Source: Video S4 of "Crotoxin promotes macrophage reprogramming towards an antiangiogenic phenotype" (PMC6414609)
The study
The authors treat macrophages with crotoxin (CTX), the main toxin of the South American rattlesnake Crotalus durissus terrificus, and test in culture whether the treated macrophages, or the medium they have conditioned, affect endothelial cell functions linked to blood vessel formation.

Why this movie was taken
It is the treated half of a pair filmed to follow cell shape and cytoskeletal dynamics during migration; Video S3 is the control, with supernatant from untreated macrophages. Endothelial cells (apparently the mouse thymic line t.End.1) were plated sparsely on type I collagen, kept 24 h in RPMI, then given supernatant from CTX-treated macrophages. In the main protocol, rat peritoneal macrophages received 12.5 nM CTX for 2 h, were washed, and conditioned fresh medium for 24 h. The movie is a single greyscale panel with no fluorescent marker described. Imaging was on an InCell Analyzer 2200 for 24 h; the legend says 60x objective, the methods 10x with a frame every 5 min. No clock or scale bar is visible in the two frames supplied, so the interval and time span of this clip are unsure.

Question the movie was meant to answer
How do the shape, edges and position of an endothelial cell behave over time in this supernatant?

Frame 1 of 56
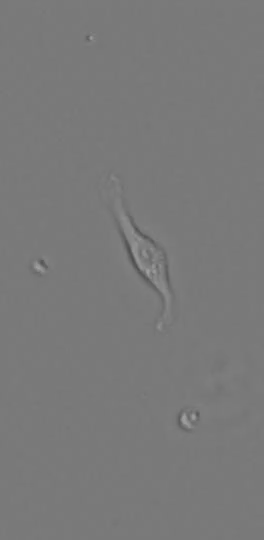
The system is a single endothelial cell on type I collagen, bathed in the secretions of crotoxin-treated macrophages. Because the macrophages were washed in the main protocol, the supernatant should act mainly through what they released, not through the toxin itself.

Endothelial cells normally crawl by pushing out thin, actin-driven lamellipodia, gripping collagen through integrin adhesions, and pulling the body and rear forward with myosin II. New vessels depend on this cycle, and the movie probes whether protrusion, adhesion and retraction still add up to travel; the untreated-macrophage control is needed to attribute any defect to crotoxin.

Now the cell is attached and stretched into a bipolar spindle, with no neighbour in contact, so its shape reflects its own grip and tension. The nucleus, with a probable nucleolus, fills the swollen middle, and granules, probably vesicles and other organelles, cluster beside it toward the shorter arm. The longer arm ends in a faint, thin fringe, probably a flat lamella, while the shorter arm narrows and bends to a small knob, which could be a retracting tail or a second small protrusion. The smooth, concave flanks suggest tension between two anchored ends. One frame cannot show which end leads, or whether the cell is moving. The small rounded bodies nearby may be detached or dead cells.

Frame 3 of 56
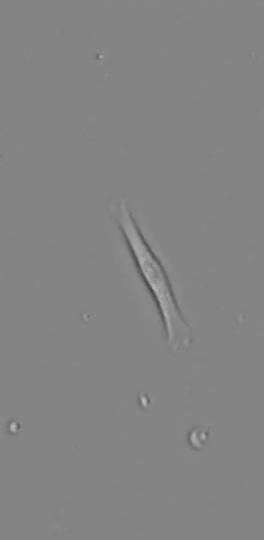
The cell is rebuilding its shorter arm as a protrusion and drawing itself into a straighter spindle, with little net travel. The bent arm with its small knob first opens into a fork, then into a thin fan with a ruffled, beaded rim, as expected if Rac-driven branched actin pushes out a lamellipodium between two side anchors. That makes the knob more likely a small or restarting protrusion than a committed retracting tail.

Meanwhile the body slims, its bulge flattens and the nucleus lines up with the long axis. The granules beside it become less conspicuous. Probably tension between the two ends stretches the cell and moves cytoplasm into the now thicker arms.

Measured against the large round body, which shifts with the field, the far end holds its place under its faint fringe, neither advancing nor retracting, and the nucleus barely moves. Both ends still carry thin lamella, so the cell may be caught between two competing fronts, though a polarity switch is also possible. Crotoxin's part cannot be judged without the control.

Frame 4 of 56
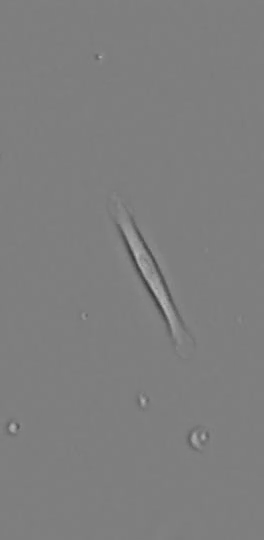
The cell stretches by pushing out its rebuilt arm while the opposite end holds its place, so it grows about 6% longer instead of travelling. The rebuilt arm's fan loses its beaded ruffles and pushes out as a thin, smooth-rimmed lamella, as if ruffling has given way to flat, adherent spreading. One side of that fan is drawn inward, so a side anchor has probably slipped or released, which would help straighten the flanks.

The opposite end keeps its tip in place under a slightly wider, faint lamella, so it grips or spreads without advancing. It could still be a second front competing for the lead, but this step is driven from one end.

The nucleus slides toward that opposite end, by roughly a quarter of a body width while nearby debris stays put, and the cell body around it narrows. The rebuilt arm is now the longer one, so "shorter arm" no longer fits. Actomyosin or microtubule-motor forces could be moving the nucleus, but the lengthening means that no end is yet serving as a released tail.

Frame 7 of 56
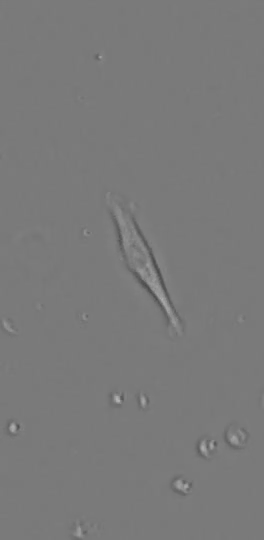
The cell breaks its tug-of-war: the rebuilt arm changes from a protrusion into a retracting tail, while the opposite end holds its ground. The arm's fan first narrows, then folds into a thin stalk whose tip stays anchored at the same place. Only afterwards does the tip jump back, leaving the cell roughly a tenth shorter. Thinning before release suggests that protrusion stopped and myosin II tension built up against a last adhesion until it slipped or was disassembled.

As the arm empties, the body widens around the nucleus and granules reappear beside it, so cytoplasm is probably being drawn back. One flank now bulges to a corner, perhaps a new side anchor. The nucleus edges further toward the opposite end, whose front broadens and carries a small ruffle at one side.

This weakens the competing-fronts reading in favour of polarization toward that end. However, its tip has hardly advanced, and the retracted tail already bears a small new lamella, so directed travel is not yet established.

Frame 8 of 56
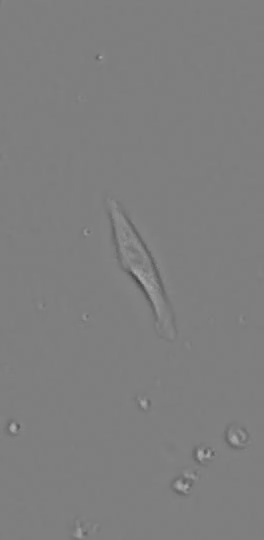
The retracted arm turns back into a protrusion, while the end that seemed to be winning loses its broad front. The arm's small new lamella widens into a flat, blunt, thin-edged foot and swings toward the flank with the corner, so its end is now about 40% wider than the stalk had been. Renewed Rac- and Arp2/3-driven actin assembly on fresh adhesions probably drives this spreading, with some cytoplasm flowing back into the arm. At the opposite end, the side ruffle disappears and the fringe narrows to a point that draws back slightly.

The corner on the flank sharpens and shifts outward, and the edge between it and the spreading foot curves more deeply inward. That supports a side anchor there, with contractile cortex or a stress fibre arching between two grips.

The nucleus hardly moves along the cell and overall length changes little. The previous note therefore leaned too far toward polarization: the fronts are alternating, and activity at both ends still yields little travel.

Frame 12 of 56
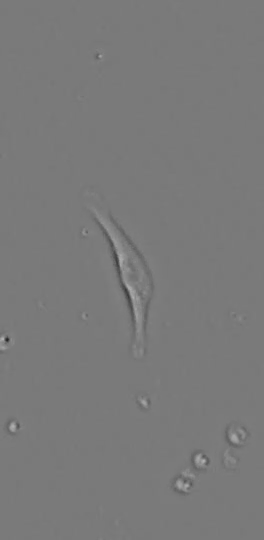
The cell turns by building a new grip to one side and then letting the old one go. The rebuilt arm's foot spreads sideways into a wide, thin fan, toward the flank with the corner, while the arm's other side stays pinned. A small ruffle appears at the fan's advancing edge. Then, within one frame, the pinned side gives way and the arm collapses into a narrow stalk on the new footing. Slow spreading followed by quick release suggests actin-driven protrusion, then myosin II pulling an adhesion loose.

The opposite end also re-extends, into a forked lamella, so strict alternation of fronts no longer holds. Both ends have stepped toward the same flank, leaving the cell bowed and roughly a tenth longer. The nucleus lags on the bulging side but slides toward the stalk, mostly during the collapse, probably carried by the recoil.

The flank corner smooths out beforehand, so any anchor there was short-lived. The cell has reoriented and shifted modestly, but neither end has become a committed tail.

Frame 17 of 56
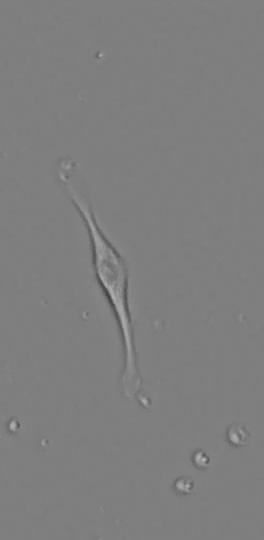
The cell completes its sideways step: the nucleus catches up with the two ends while both arms keep extending. It drifts steadily, by nearly a body width, toward the flank the ends had already reached, and the bowed cell straightens. Tension between the two grips probably pulls the body into line, like a bent cable being tightened. This is the clearest displacement of the cell body so far, but it runs across the long axis, not behind one leading end.

The cell is now roughly 40% longer. The rebuilt arm advances quickly at first, then slows beside a small debris particle and spreads a thin foot. The opposite front alternates: its arm thins as the nuclear region swells, widens under a broad lamella, then thins again, probably as contraction shifts cytoplasm between arm and body. A ruffled cluster now sits at its tip, perhaps lamella folding back, although attached debris is possible. With protrusion outpacing release, still no committed tail has formed.

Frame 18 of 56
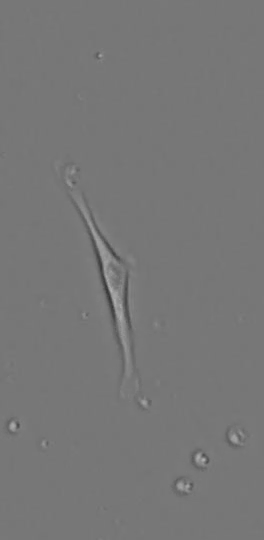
The cell opens a third site of protrusion, directly from the flank beside its nucleus, while both ends stay attached. The cell's edge was already faint there; now a small, thin lamella spills past a sharpened corner, with the margins on either side drawn taut toward it. Local Rac-driven actin assembly probably pushes it out, and new adhesions may be turning it into a side anchor. An earlier flank corner was short-lived, so this one may not last either.

The opposite flank flattens from a bulge into a nearly straight line, the body narrows to a wedge, and the nucleus looks slimmer and shifts slightly toward the new lamella. Tension among three grips could explain this better than travel, since overall length barely changes.

The far tip's ruffled cluster moves slightly inward while nearby debris stays put, so it is coupled to the cell, favouring folded lamella or carried debris. The other foot splits into a fork, so no committed tail forms.

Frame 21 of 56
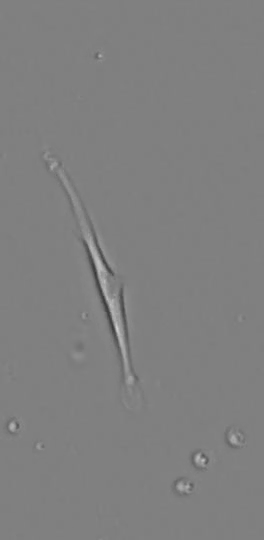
The cell again grows from both ends, about a tenth longer, while its third protrusion stalls. At the far end opposite the rebuilt arm, thin lamella appears ahead of the ruffled cluster; the cluster and thicker arm then follow it. That order suggests actin-driven protrusion laying down a new grip before cytoplasm moves forward. The cluster's advance supports folded lamella or cell-carried debris over a fixed particle. This arm broadens, with a faint step on its flank where thin lamella may be spreading.

The rebuilt arm's forked foot becomes a rounded, thin lamella beyond a sharper neck. The debris beside it meets the foot and disappears from its place; a bright spot at the neck could be that particle carried rearward by actin flow, though it may have floated off.

The flank lamella flickers without growing, and its corner slides with the nucleus toward the rebuilt arm. A firm side anchor is therefore less likely. The nucleus moves away from the most advanced tip, so body travel remains uncoupled from protrusion.

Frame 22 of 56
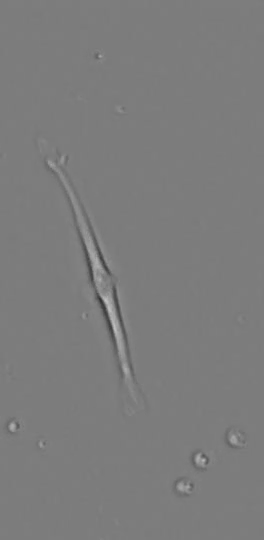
The cell swaps the side of its body that protrudes while still spreading at both ends. The flank lamella beside the nucleus shrinks to a small lobe, and its corner draws inward. The opposite flank, nearly straight before, now bulges to a corner where the edge fades under a very faint fringe, probably a new thin lamella. The nucleus shifts about a quarter of a body width that way while nearby debris stays put. Release of a weak grip and cortical tension could move it, with or without pull from the new side, and this further argues against a firm anchor on the old flank.

At the far end, thin lamella again extends ahead of the ruffled cluster, which now separates into a bent tip and a side ruffle, favouring folded lamella over one carried particle. The rebuilt arm's foot widens into a fork as its neck opens. The bright spot at that neck persists and shifts toward the nucleus, which fits material carried rearward with the cell, though pooled thick cytoplasm could look the same. The cell is slightly longer, with neither end acting as a tail.

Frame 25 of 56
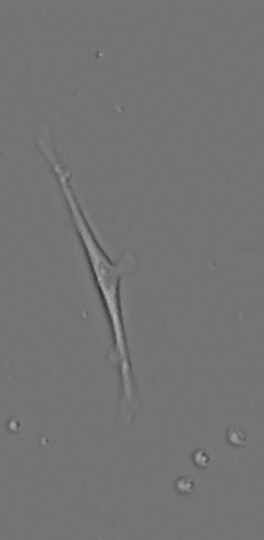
The cell shifts protrusion back and forth across its nucleus, then commits briefly to the original flank, where a thin lamella now reaches well beyond the body. That flank first swells, shrinks back to a corner as a faint fringe reappears opposite, then bursts out within one frame while the opposite edge turns smooth and taut. The nucleus shifts about a quarter of a body width toward whichever side is active. Actin-driven fronts on the two sides may be competing through shared membrane tension or Rac. The side swap in the previous note was therefore temporary.

At the far end, thin lamella lengthens into a narrow point, mostly in one step, while the ruffled cluster slides rearward. Retrograde actin flow could carry folded membrane that way, though the thick arm may simply be retracting.

The rebuilt arm's forked foot narrows and advances, and a small lobe appears on its side. With the cell about 7% longer and no tail released, extra fronts still add shape change more than travel.

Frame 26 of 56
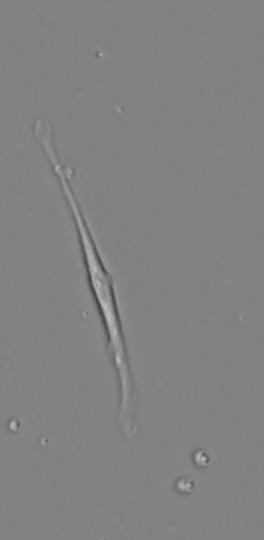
The cell withdraws its side front within one frame and puts its spreading back into the two ends. The thin lamella that had burst out beside the nucleus is gone, leaving only a faint, blunted corner, and the flank there is nearly straight. A protrusion lost this fast had probably not matured its integrin adhesions, so the previous note's "commits" was too strong. Myosin II tension along the stretched spindle, or loss of local Rac activity, could have pulled it in.

The nucleus settles back toward the long axis and slides along it toward the rebuilt arm while nearby debris stays put, as expected if a sideways pull was released.

Both tips advance meanwhile, lengthening the cell by about 6%. The far end's point rounds into a rimmed lamella, and its ruffled cluster compacts into a knob without moving much. The rebuilt arm's foot narrows, ends in a curled rim, and loses most of its side lobe. This fits fronts competing for shared actin or membrane, still without a released tail.

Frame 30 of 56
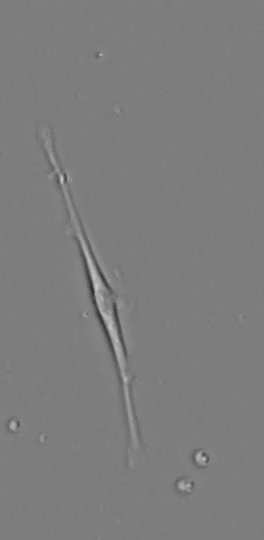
The cell now shifts as a unit along its axis toward the rebuilt arm, the clearest sign yet that protrusion at one end is coupled to movement of the body. That arm's tip advances throughout, first as thin lamella, then as a rounded foot, and its thick cytoplasm follows. The nucleus slides the same way while nearby debris stays put. At the far end, the lamella narrows to a small bulb and its tip and compacted knob creep rearward, mostly after the rebuilt arm has begun advancing.

Actin-driven protrusion on new adhesions is probably pulling the body, while myosin II tension draws in the weakening far front. Yet the rebuilt arm gains about three times what the far end gives up, so the cell is roughly 6% longer and the far end is at most a slowly yielding tail.

Side fronts also persist: a small lobe appears on the far arm's flank, and the corner beside the nucleus releases another thin lamella in the last step. This polarity may therefore be temporary.

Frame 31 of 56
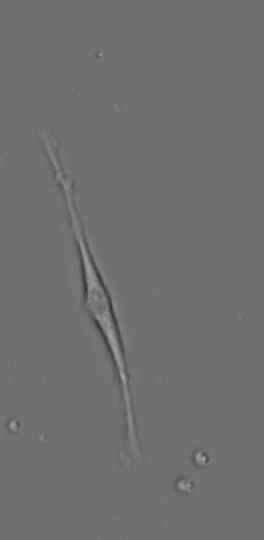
The cell swaps protrusive flanks again, and its run toward the rebuilt arm pauses. The thin lamella just released beside the nucleus is gone, leaving that edge smooth and taut, while the opposite flank bulges to a corner whose margin fades, probably as a new thin lamella starts. The nucleus moves about a quarter of a body width toward this corner while most nearby debris stays put. Loss of a weakly adherent front and tension in the taut cortex could push it, with or without pull from the new side. A small particle beside the new corner disappears; the cell may have touched or covered it, or it may have floated off.

The rebuilt arm's forked foot fills into a rounded, rimmed lamella without advancing, so it spreads its grip instead of travelling. The far tip draws back slightly, its knob loosens into an irregular ruffle, and the arm's side lobe vanishes. This supports the earlier suspicion that the polarity was temporary.

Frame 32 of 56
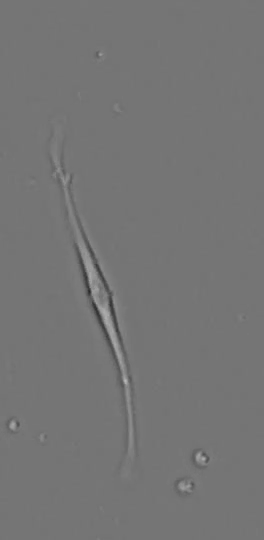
The cell abandons its newest side front and puts its spreading back into the two ends, growing about 6% longer while its body slims. The flank that had bulged to a fading corner is drawn nearly straight, so the lamella suspected there never matured into a grip. The nucleus returns about a fifth of a body width toward the original flank, where only a tiny lobe marks a sharpened corner. With so little protrusion on that side, axial tension straightening the spindle probably centres the nucleus better than a pull from a new front.

The far end reverses its slow withdrawal: thin lamella lengthens and swings toward the original flank, while the ruffled knob stays put behind it, suggesting new actin growth ahead of an older, folded region. The nucleus slides about a third of a body width along the axis toward this end while debris stays put, giving back part of its recent run toward the rebuilt arm. That arm's rounded foot narrows to a faint point and edges forward. Both ends advance at once, so the far end is no longer even a yielding tail, and the body's short run along its axis is being undone.

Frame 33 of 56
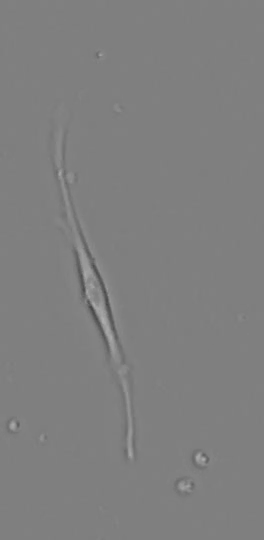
The cell breaks off its two-ended stretch: the rebuilt arm gives up its thin front while protrusive activity moves to sites along the shaft. That arm's faint terminal lamella disappears, leaving a blunt, dense tip about where the thicker arm had ended, so the leading sheet probably withdrew while an older grip held. Closer to the nucleus, the bright spot on this arm becomes a pale swelling with thin margins, as thick cytoplasm draws back toward the body. Contraction could be pooling cytoplasm there, or a small side lamella may be opening.

The far end still edges forward, and a faint new lobe fans from its arm on the flank opposite the original one. The ruffled knob now looks like a rounded body beside the arm, so a bleb or carried debris becomes possible again alongside folded lamella.

The nucleus shifts roughly a third of a body width toward that opposite flank, where a small notched corner forms, while the original flank rounds smoothly. Its centring was therefore brief, and side-to-side shifting continues without clear travel.

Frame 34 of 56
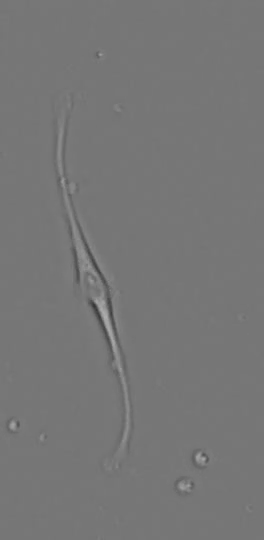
The cell restarts protrusion at several sites at once, again without a released tail. The rebuilt arm, blunt a frame ago, fans out a thin, ruffled foot that swings toward the flank opposite the original one, bending the arm that way. Its loss of a front was therefore temporary; probably the older grip held while new branched actin formed beside it.

Next to the nucleus, the small notch on that same flank opens into a wide gap in the cell's edge, with a faint skirt beyond, as expected of a thin lamella spilling out. The original flank also bends to a corner with a very faint fringe, so the two sides are now active together, while the nucleus barely moves. Opposed pulls could be holding it there.

At the far end, thick cytoplasm fills much of the former pale lamella behind a small ruffled tip, and the side lobe vanishes. The rounded knob slides rearward with the bright spot beside it, suggesting it is coupled to the cell. The cell lengthens by only about 5%.

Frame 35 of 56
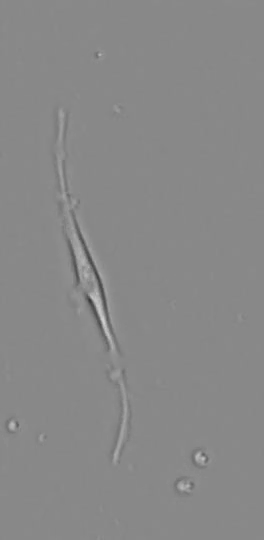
The cell withdraws its sheets at both tips and moves its spreading to its sides, shortening by about 6%. The rebuilt arm's ruffled foot vanishes, leaving a blunt tip close to where the foot began, so the restart in the previous note was brief; an older grip probably held while the new sheet collapsed. The far end retreats further and loses its ruffled tip. Its knob slides toward the nucleus again, which fits an object coupled to the cell, carried by retraction or rearward actin flow.

Beside the nucleus, the skirt on the flank opposite the original one grows into a thin, ragged lamella, while the original flank loses its fringe and pulls in smooth and taut. The nucleus shifts about a fifth of a body width toward the active side, so the balance of opposed pulls did not last.

Along the rebuilt arm, thick cytoplasm breaks at a pale stretch beside an enlarged side lobe, probably a thin local lamella or cytoplasm drawn away. Shortening from both ends still produces little travel.

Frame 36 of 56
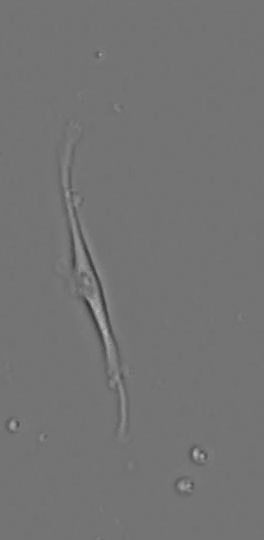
The cell pulls both ends inward while its side front keeps spreading, leaving it about a tenth shorter. The rebuilt arm gives up the most: its blunt tip jumps toward the nucleus and swings toward the original flank. The older grip suspected there has therefore released or slipped, probably under myosin II tension. The pale stretch along that arm refills with thick cytoplasm, so it was not a lasting thin lamella; contraction may be pushing cytoplasm together.

The far end draws back about half as much, but opens a pale, thin fan tilted toward the original flank. Its knob stays almost in place, so tip retraction alone does not carry it.

Beside the nucleus, the gap in the thick edge more than doubles, and the lamella beyond it now spreads toward the far end, outlasting many earlier side fronts. The opposite edge stays taut. The nucleus slides about a quarter of a body width toward the retracting arm, perhaps carried by recoil or contraction, so this is still not travel behind a leading front.

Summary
An endothelial cell crawls by pushing out actin-driven lamellae, gripping collagen through integrins and pulling its body and rear forward with myosin II; here those steps seldom combined into travel. Times are frame numbers; if the 56 frames span the stated 24 h, each step is about 26 min.

The cell began as a short spindle. By frames 3–4 it rebuilt its bent arm as a lamella while the far end held; that arm retracted by frame 7 and spread again by frame 8. By frame 12 it had spread sideways and released an old grip, and by frame 17 the nucleus had followed across the long axis. Both arms then extended, to just over twice the starting length by frame 32. Thin side fronts beside the nucleus came and went from frame 18. A shift toward the rebuilt arm by frame 30 paused by 31 and was partly undone by 32. Both ends shortened in frames 35–36. From frame 41 a new branch grew from the rebuilt arm and replaced its old end, which slowly shrank to a stub; by frame 56 the cell spanned about three times its starting length.

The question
In this supernatant the cell stayed attached and protrusive but became a very long, thin spindle with unstable edges: terminal lamellae spread, forked, ruffled and withdrew, while side fronts switched flanks (frames 18–26, 31–36). Its nucleus ended only one to two body widths from where it was at frame 3. The control cell, in untreated-macrophage supernatant, stayed compact (at most about twice as long as wide), lost its one long tail by frame 4, and travelled about six of its own body widths. Protrusion was therefore active but poorly coupled to movement in the treated cell. With one cell per condition, the contrast suggests an effect of the crotoxin-conditioned supernatant without proving it.

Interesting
First, the cell roughly tripled in length while its arms thinned. Protrusion may outpace adhesion release, perhaps through weak RhoA–ROCK contractility; in monocytes, blocking Rho or ROCK gives elongated trailing ends, apparently where adhesion is strong (PMC4848558). The elongation is certain, the cause unsure. Paxillin and myosin light chain reporters, with ROCK inhibition or activation in both supernatants, would test this.

Second, side fronts switched across the nucleus, often with nuclear shifts toward the active side (frames 22, 25, 31, 35). Fronts may compete for Rac activity or through membrane tension, which limits secondary fronts in neutrophils (PMC4900667). I am fairly confident of the pattern, less of the mechanism; frame 32 suggests axial tension can also centre the nucleus. A Rac biosensor, local photoactivation and LINC-complex disruption could separate these.

Third, a ruffled knob on the far arm lagged behind new lamella and slid rearward (frames 21–25, 34–35), ending beside the cell body by frame 56. It could be folded membrane or debris carried by actin flow. Coupling to the cell is likely, its identity uncertain. LifeAct with a membrane dye and collagen-bound beads would help.

